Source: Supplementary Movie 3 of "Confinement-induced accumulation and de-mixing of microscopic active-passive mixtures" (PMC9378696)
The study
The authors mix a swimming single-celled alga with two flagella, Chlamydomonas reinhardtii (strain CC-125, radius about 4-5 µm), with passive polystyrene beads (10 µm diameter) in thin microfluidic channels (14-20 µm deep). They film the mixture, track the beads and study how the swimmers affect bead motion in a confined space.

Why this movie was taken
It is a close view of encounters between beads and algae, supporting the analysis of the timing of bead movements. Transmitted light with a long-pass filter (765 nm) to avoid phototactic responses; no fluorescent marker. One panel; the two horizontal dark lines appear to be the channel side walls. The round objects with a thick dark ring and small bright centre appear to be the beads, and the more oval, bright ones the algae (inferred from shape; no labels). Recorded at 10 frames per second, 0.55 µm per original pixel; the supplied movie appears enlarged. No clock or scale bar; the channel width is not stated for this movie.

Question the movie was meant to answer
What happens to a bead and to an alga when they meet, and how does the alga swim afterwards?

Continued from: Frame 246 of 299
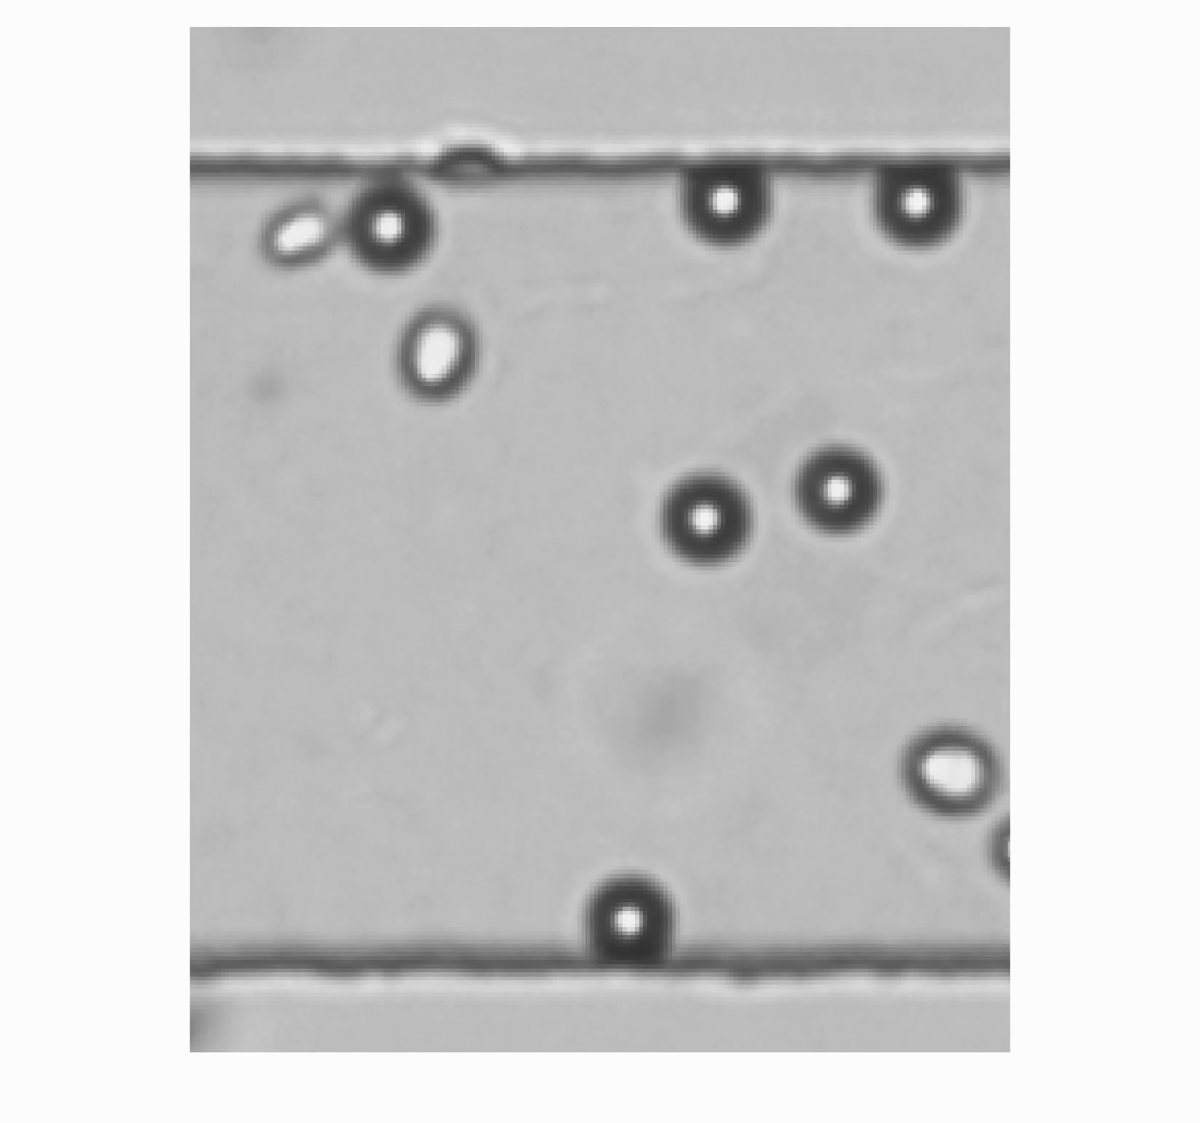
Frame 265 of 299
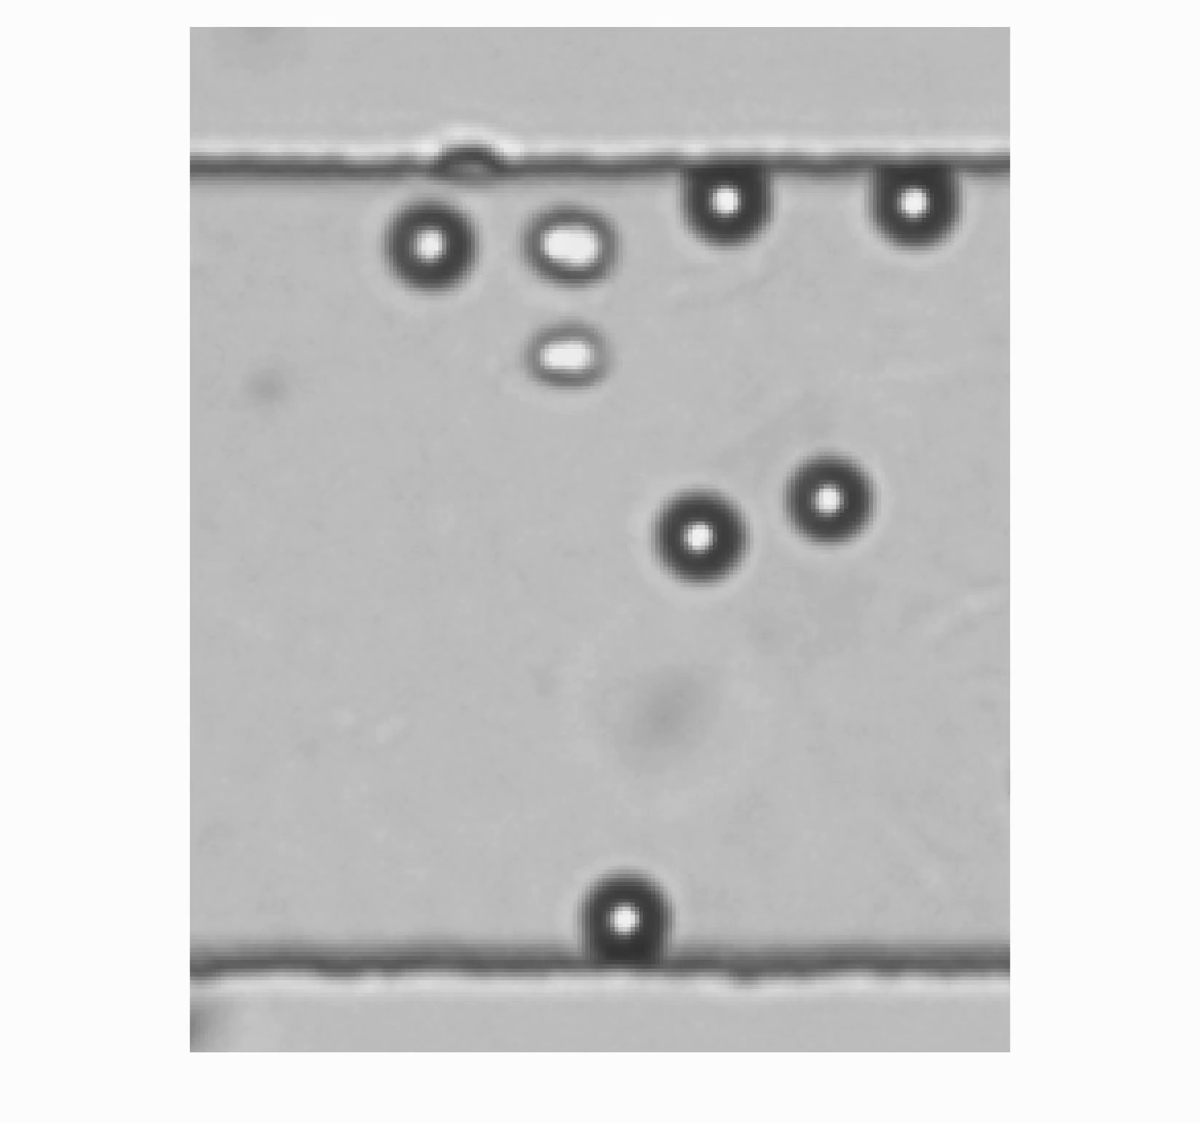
The wall bead holds the narrow alga only for a time: the cell frees itself by sliding round the surface. Its body swings through about 80° and it travels about 120° round the bead in near contact, accelerating from about 5 to 30 µm/s. Its motor is therefore intact; thrust aimed into the bead probably held it until reorientation, perhaps helped by the moving bead, opened a way past. The first alga skirts the opposite flank at about 13 µm/s, turns to run parallel to the wall, and both leave the bead, side by side with centres about 14–15 µm apart.

The bead shifts another 2.7 µm off and along the wall, largely toward the arriving first alga, then backs up nearly 2 µm once the two cells crowd it. That fits inward flow giving way to close-range pushing, with the reversal when the first alga's centre is about 13 µm away. It then follows the departing cells by about 4 µm, so backward flow does not always dominate, and "near-fixed obstacle" was too strong. The neighbouring wall beads barely move, arguing against uniform drift, though the bead pair creeps about 2 µm. The coupled pair near the far side wall has now left the view, so how it ends is unseen.

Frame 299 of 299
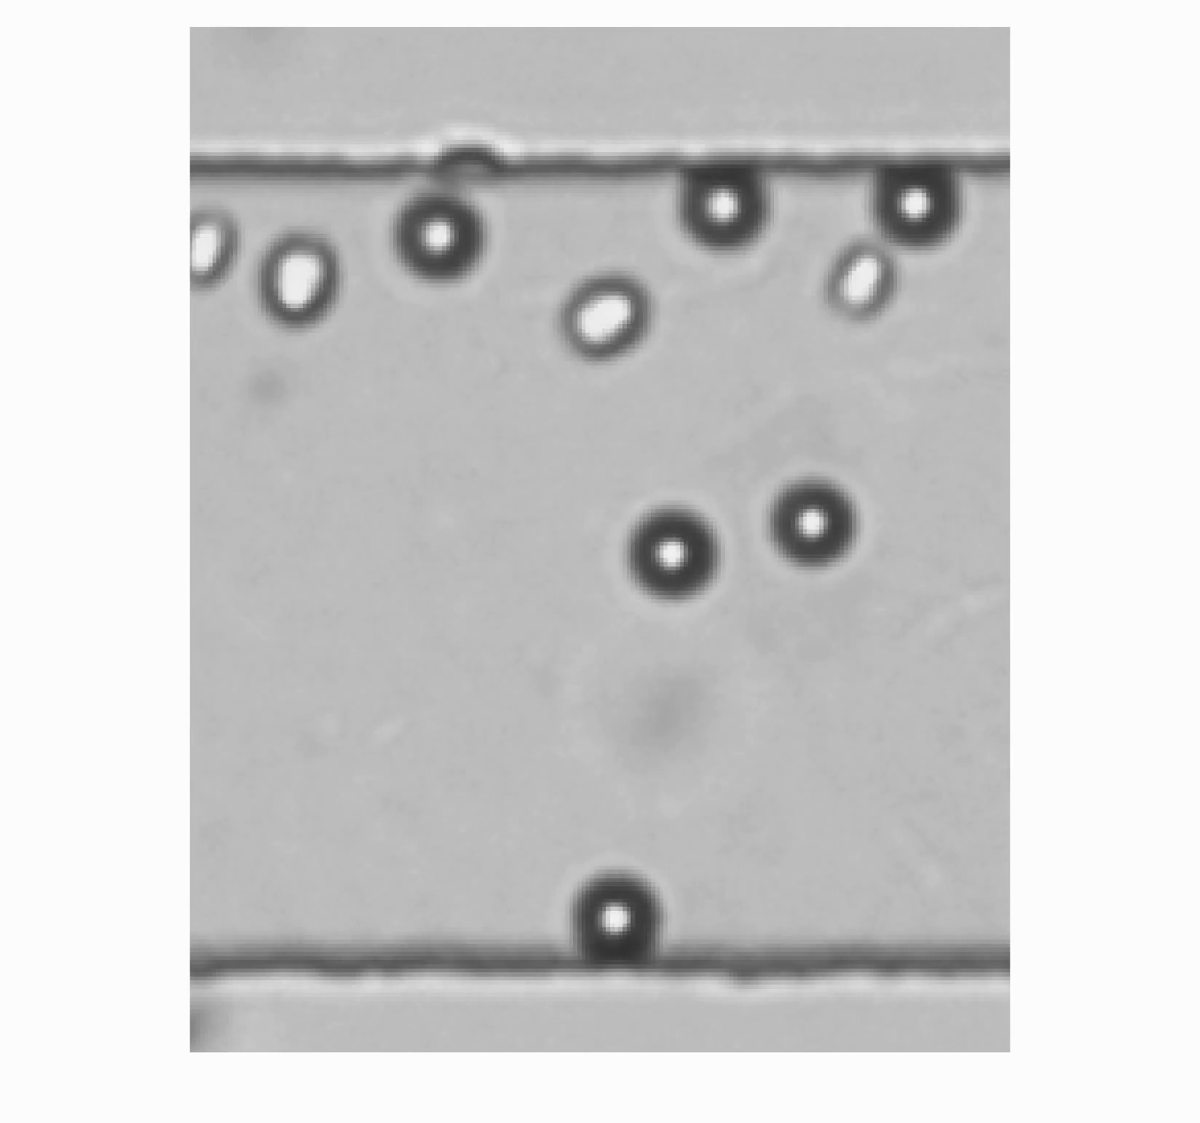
The first alga and the narrow alga travel as a loose pair to the middle wall-side bead, then part there. For more than 2 s their centres stay 13–15 µm apart while the line between them turns about 100°, and the narrow cell slows from over 30 to 5–9 µm/s as it draws alongside. Flagellar contact or coupled flow could link them, as in the earlier pair. The first alga reaches the bead at about 9 µm/s and stays almost touching it, at 1–5 µm/s for some 0.6 s at first. Its body then swings through roughly 100°, and it leaves back toward mid-channel at about 8–13 µm/s. The narrow alga rounds the same bead at 12–24 µm/s, slows and reorients at the next wall-side bead, and slips along its flank. Both beads shift less than 1 µm, so wall-held beads probably deflect cells while absorbing little of their thrust. Flagellar contact could drive the turns, although these cells also turn alone, and the first alga turns in its usual sense.

The bead they left follows them by over 1 µm, mostly early on, then stalls. The mid-channel pair drifts about 4 µm with no alga within about 28 µm, so collective flow or background drift must add to close encounters.

Two algae enter, one approaching the first wall-side bead at about 10 µm/s. Over the movie, contact redirects or delays cells without disabling them, while bead displacement depends on alignment and wall restraint.

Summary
Each *Chlamydomonas* cell is a motor whose unresolved flagella probably supply the force; the beads are cargo or obstacles. In this shallow channel a bead moves far only when a cell's thrust stays aligned with it. The first alga pushed its bead about 12 µm during 6.6–7.6 s, until the push became off-centre and the cell slipped past. The largest alga carried another bead from about 12.8 s until it left view near 14.7 s. Around 14.7–17.9 s the first alga pushed and passed round the upper mid-channel bead, then left. Over 30 s that bead ended about 31 µm from its start, whereas its lower neighbour, jostled repeatedly, ended only about 4 µm away. Beads at the side walls mostly moved a few micrometres, though one was drawn off the wall and ended 9.5 µm away, and cells there were delayed or turned: the narrow alga stalled for some 2.5 s (about 21.4–24 s) before sliding free. Beads also moved without contact. Mid-channel beads beside a cell, 16–30 µm from it, moved on average 1–2 µm/s against its travel, beads behind it were drawn after it, and beads ahead were pushed within about 16 µm. Beads more than 60 µm from every alga moved at about 0.3–0.4 µm/s, so flow from the cells exceeds background drift.

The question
Partly answered. Meetings push beads ahead (frames 67–77 and 132–143), shift them sideways or backward as the cell passes (96–113), or barely move them at a wall (216–240, 273–299). The alga may push, slip along the flank, move round the bead or stall, but cells whose departure was visible swam away, typically at 8–30 µm/s. The first alga came close to beads seven times in 30 s, in quick succession. It kept turning in one sense, about 1,300° in all, and this bias alone could bring it back to the same beads. Contact did not generally sharpen its turning: beside the mid-channel bead its body rotated at about 16°/s, against roughly 40–60°/s just before and after. Turns at the wall-side bead were faster, so touch may matter there, but algae also turn and loop in open fluid (43–67, 104–123). Flagella are unresolved, meetings are few and some cells leave view, so touch and flow cannot be separated, nor can timing statistics be drawn.

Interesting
The narrow alga swam fastest, up to nearly 40 µm/s, yet made tight loops away from beads (10–12.5 s), while the first alga curved persistently one way. Unequal beating of the two flagella is probable; in other work that asymmetry gives confined cells a chiral path (PMC9683786), and a smaller body may suffer less confinement drag. I am confident of the turning, unsure of the cause. High-speed flagellar imaging across cell sizes and channel depths would test it.

Two algae stalled near the far side wall, then revolved around each other by more than 200° with a nearly fixed spacing of about 15 µm (18.5–24 s). The first and narrow algae later stayed 13–15 µm apart for over 2 s (26–28.3 s) before parting. Touching or tangled flagella, or coupled flow, could link such pairs. Confidence in the coupling is moderate, in the mechanism low. Labelled flagella, or mutants with short or missing flagella, would help.

Beads ahead of a cell were twice drawn toward it and then pushed away once their centres were 13–15 µm apart (12.6–13 s and 24–25 s). Other work puts the end of a cell's forward flow at about 21 µm in weak confinement and 11 µm in strong (PMC8758135), so the switch may mark that point here. Two cases are few; small tracer particles would map the flow.

Algae waited at wall-side beads for 0.6–2.5 s before reorienting and leaving. Escape may require the cell to turn its thrust off the bead, or a flagellar response to touch. The delays are clear but few. Many repeats with fixed beads, comparing wild type with mutants defective in flagellar mechanosensing, could distinguish these.

